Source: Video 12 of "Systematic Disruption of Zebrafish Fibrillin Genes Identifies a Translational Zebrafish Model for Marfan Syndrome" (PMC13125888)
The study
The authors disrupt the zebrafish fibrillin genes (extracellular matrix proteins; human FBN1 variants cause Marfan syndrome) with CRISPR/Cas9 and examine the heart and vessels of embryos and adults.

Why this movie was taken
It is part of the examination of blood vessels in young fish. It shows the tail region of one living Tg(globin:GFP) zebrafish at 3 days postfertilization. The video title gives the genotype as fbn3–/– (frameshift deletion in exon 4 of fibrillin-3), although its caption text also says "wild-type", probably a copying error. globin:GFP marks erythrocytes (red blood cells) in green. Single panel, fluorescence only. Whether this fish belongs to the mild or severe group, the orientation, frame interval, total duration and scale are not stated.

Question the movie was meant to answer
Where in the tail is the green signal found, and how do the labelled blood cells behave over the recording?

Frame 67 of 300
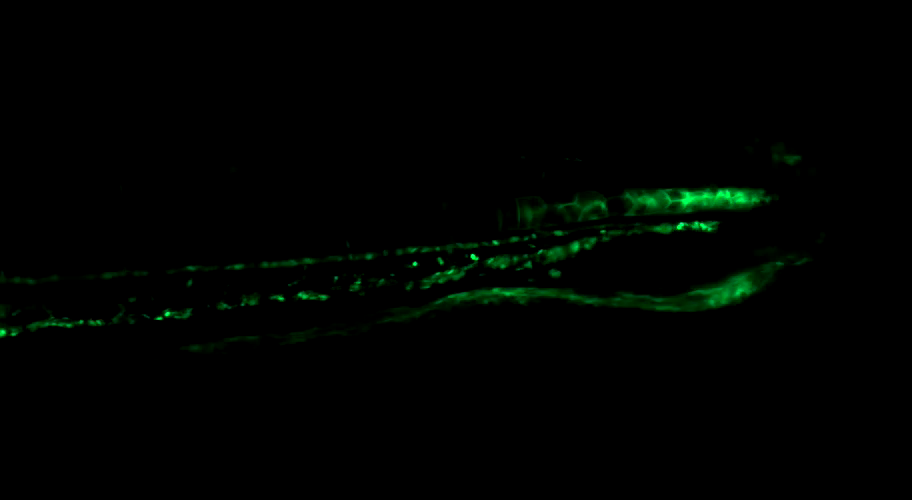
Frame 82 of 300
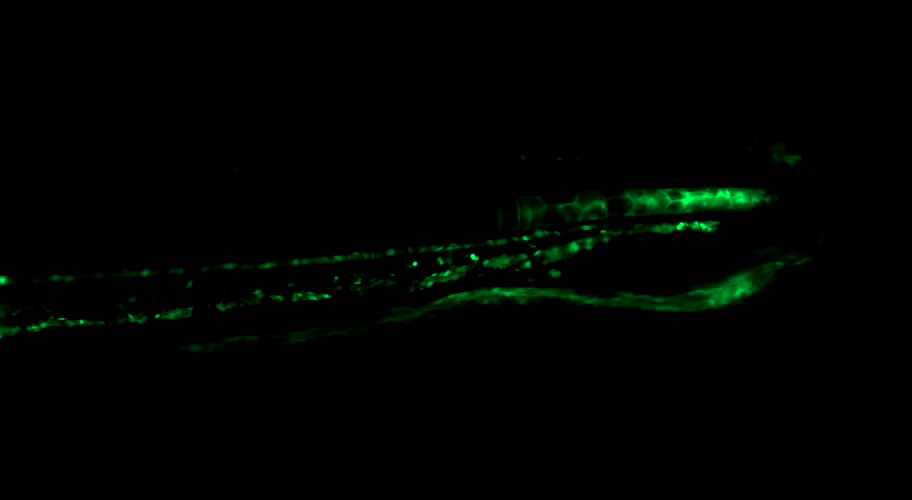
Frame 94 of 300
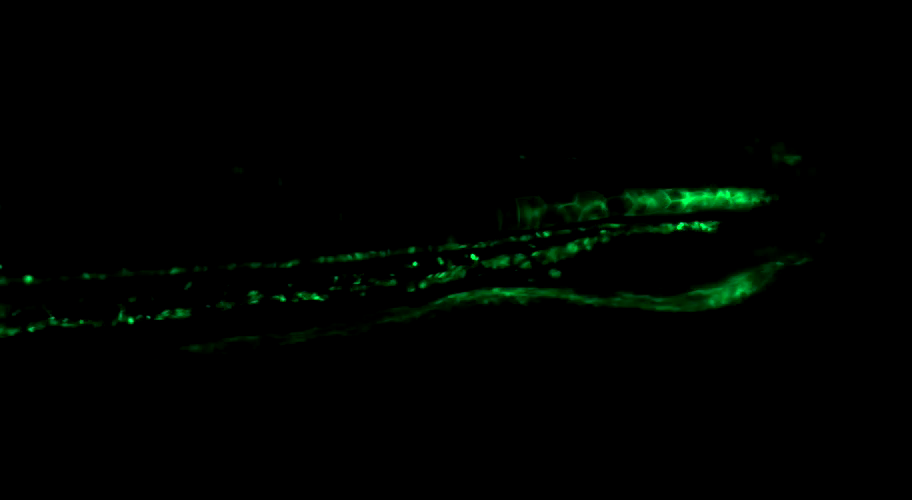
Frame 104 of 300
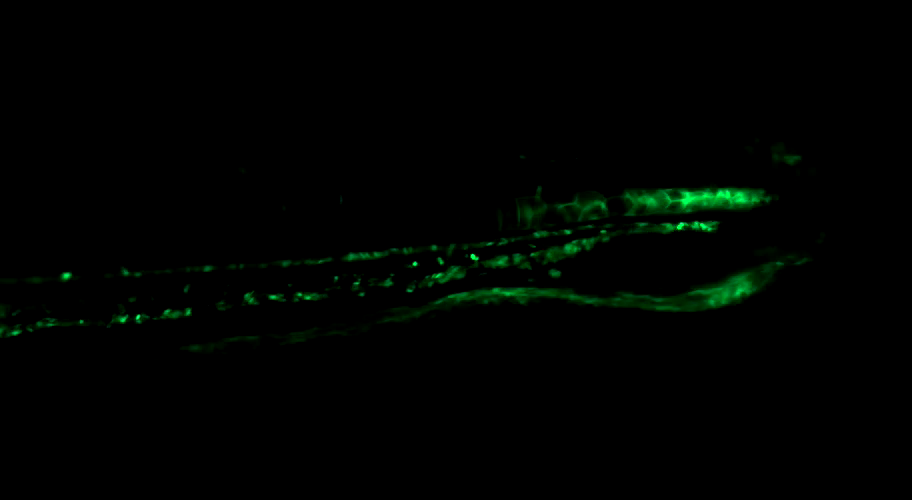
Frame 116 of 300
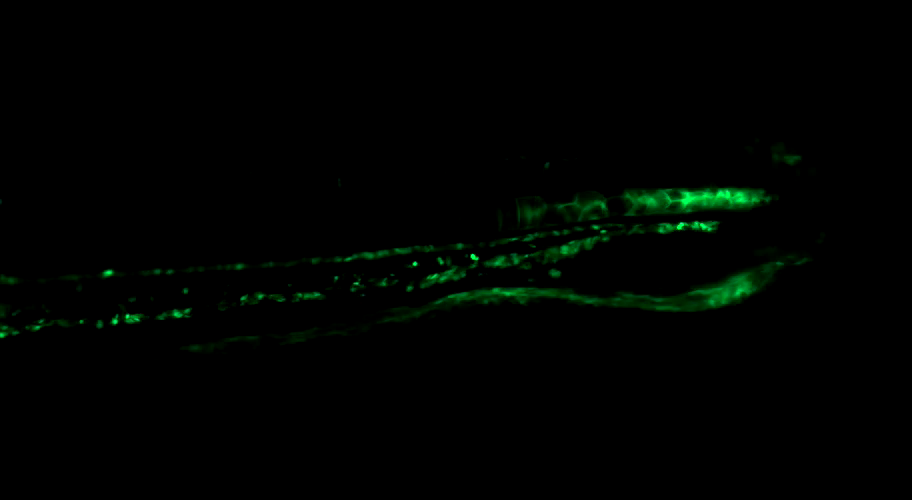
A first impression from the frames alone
A slow cell at the vein's dorsal margin reaches the strand's foot, and the strand's lower part is then gone. Seen: through about frame 94 the strand runs down to the vein's dorsal edge and ends in a small bead. From about frame 67 a flattened labelled cell lies on that edge just tailward of the strand. It creeps headward at clearly less than half the pace of cells in the main stream. By frame 94 signal at the foot is brighter; from about frame 103 to the end only a short upper stub remains. The notes treat the strand as fixed, so this lasting change is not explained by them. Inference: the strand could be a stretched erythrocyte or a narrow plexus channel holding cells, and the arriving cell may have dislodged, plugged or joined it. The order of events is suggestive, but a causal link is a guess, and a small focus shift remains possible.

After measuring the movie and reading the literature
Fixed strand beside tail vein snaps, flows away
In one 3-day-old zebrafish, a thin green strand fixed at the upper edge of the tail vein brightened when a slow labelled cell reached its foot, then thinned and broke within about five movie frames, leaving a stub and an empty gap to the end of the recording; whether the cell caused the break is untested.

One strand in one fish was followed; its identity and the cause of its break could not be tested, because there is no vessel or macrophage marker, no second case and no wild-type partner movie.

The tail vein carries globin:GFP red cells headward (leftward). Near the trunk end a thin labelled strand, about 16 pixels long, slants to the vein's dorsal edge and ends in a bright bead. It keeps its place for some 90 frames while cells stream below.

The first reader's observation holds. A flattened bright cell appears on the edge just tailward at about frame 61. Until frame 82 it moves about 0.25 px/frame, a fifth of vein-centre pace; it then speeds up to about 1 px/frame, so the creep is only its first part. It sits at the foot in frames 89-95, giving the movie's highest foot signal. The lower strand brightens meanwhile. This is not glow: equally bright feet give 11 before the event and zero after the break. In frames 97-101 the lower end swings downstream and narrows; at 103 one bead lies in the gap and at 104 it is empty. Signal falls from 16.8 to 1.4 between frames 98 and 103 and does not return. The upper stub and fixed spots do not dim, and drift is at most 0.08 px.

My best reading, an inference, is a stretched red cell or remnant wedged by its upper end in a blind or regressing plexus branch or wall gap. Redundant branches are being removed up to this age. Steady signal before and no entry after argue against an open channel. The cause is weaker. The only clear edge-lane arrival before the break precedes it directly, but four earlier foot peaks of five did nothing, and the break falls in a fast phase of arterial flow. I give the arriving cell even odds of having contributed. A phagocyte process, or a cell stuck partly through the wall, stays possible.

Lasting changes are not unique here: the detector finds eight in this movie, including a cell that slid away.

The paper cites this movie pair for erythrocyte leakage and diffuse fluorescence; I found no trapped or detached strand in the passages read, and Supplemental Figure 6B was readable only as a legend. The lost material enters the stream, so the event is not evidence of leakage, and no link to fbn3 can be drawn. Nearest known: neutrophil tethers breaking under flow and red cells lingering at junctions. I class it as a single new case of a known kind. Faster imaging with labelled endothelium, counting such strands in siblings, would decide.

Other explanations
1. Channel that emptied. For: side paths that carry cells exist elsewhere. Against: near-constant signal for 90 frames, no moving beads, nothing entered the gap afterwards. A plugged channel releasing its content stays possible: 0.2, overlaps with the lead.
2. Coincidence: the strand failed under ordinary pulsatile drag. For: n=1; 4 of 5 foot peaks did nothing; a faster arterial phase at frames 97-103. Against: the break followed the strongest foot signal and the only clear edge-lane arrival within about 10 frames. 0.35.
3. Process of a phagocyte that took up GFP, retracting. For: the paper describes degrading leaked erythrocytes. Against: the free end moved with the flow and the upper part did not shorten. 0.15.
4. Cell caught partly through the wall. For: leakage is claimed in this genotype. Against: the lost part went into the stream, not outward. 0.1; a stuck partial exit cannot be excluded.
5. Focus, drift, bleaching, glow, threshold or compression artefact. Against: flat controls, drift no more than 0.08 px, glow test, stepwise narrowing over several real images. 0.03.
These overlap and do not sum to 1.

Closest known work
Nearest opened: PMC4928115 (passages), neutrophil tethers bear load and break under flow in a flow chamber. Same: thin cell-derived strand breaking under drag. Differs: neutrophil, in vitro.
PMC10706262 (passages): caudal vein plexus; redundant branches eliminated until 3 dpf; endothelial bridges thin and rupture. Same: site and stage. Differs: endothelial, slower, no blood-cell strand.
PMC13351919 (passages): red cells linger at bifurcations in vivo. Same: slowed red cell at a junction. Differs: transient, nothing breaks.
PMC5054008 (passages): red-cell behaviour in this plexus, simulation; no detached strand in passages read.
PMC8594921 (abstract only): erythrocyte clots in this plexus in smarca5 mutants.
Left as new: one in vivo instance of a globin:GFP-labelled strand at the caudal vein parting.

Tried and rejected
Focus/drift/bleach: rejected. Glow from the bright foot as the source of strand brightening: rejected. Duplicate frames: regular throughout, do not create the event. Flow surge: vein pace near frame 98 is 1.83 px per real image, within 1.67-2.0 before; a faster arterial phase at frames 91-103 is present in both estimates (4.7-4.8 px per image at correlation about 0.6; bright-cell track) and is NOT rejected as a contributor. Base rate: a persistent-step detector gave 8 changes in this movie, 4 of them losses, including this one; another, at (189,282), is a cell that slid ventrally, rounded up and faded. So lasting local changes are not unique here. Detector on dextran tails: 0 events in mmc8, 86 in mmc7 (listed ones cluster late, probably whole-fish movement): not a usable control.

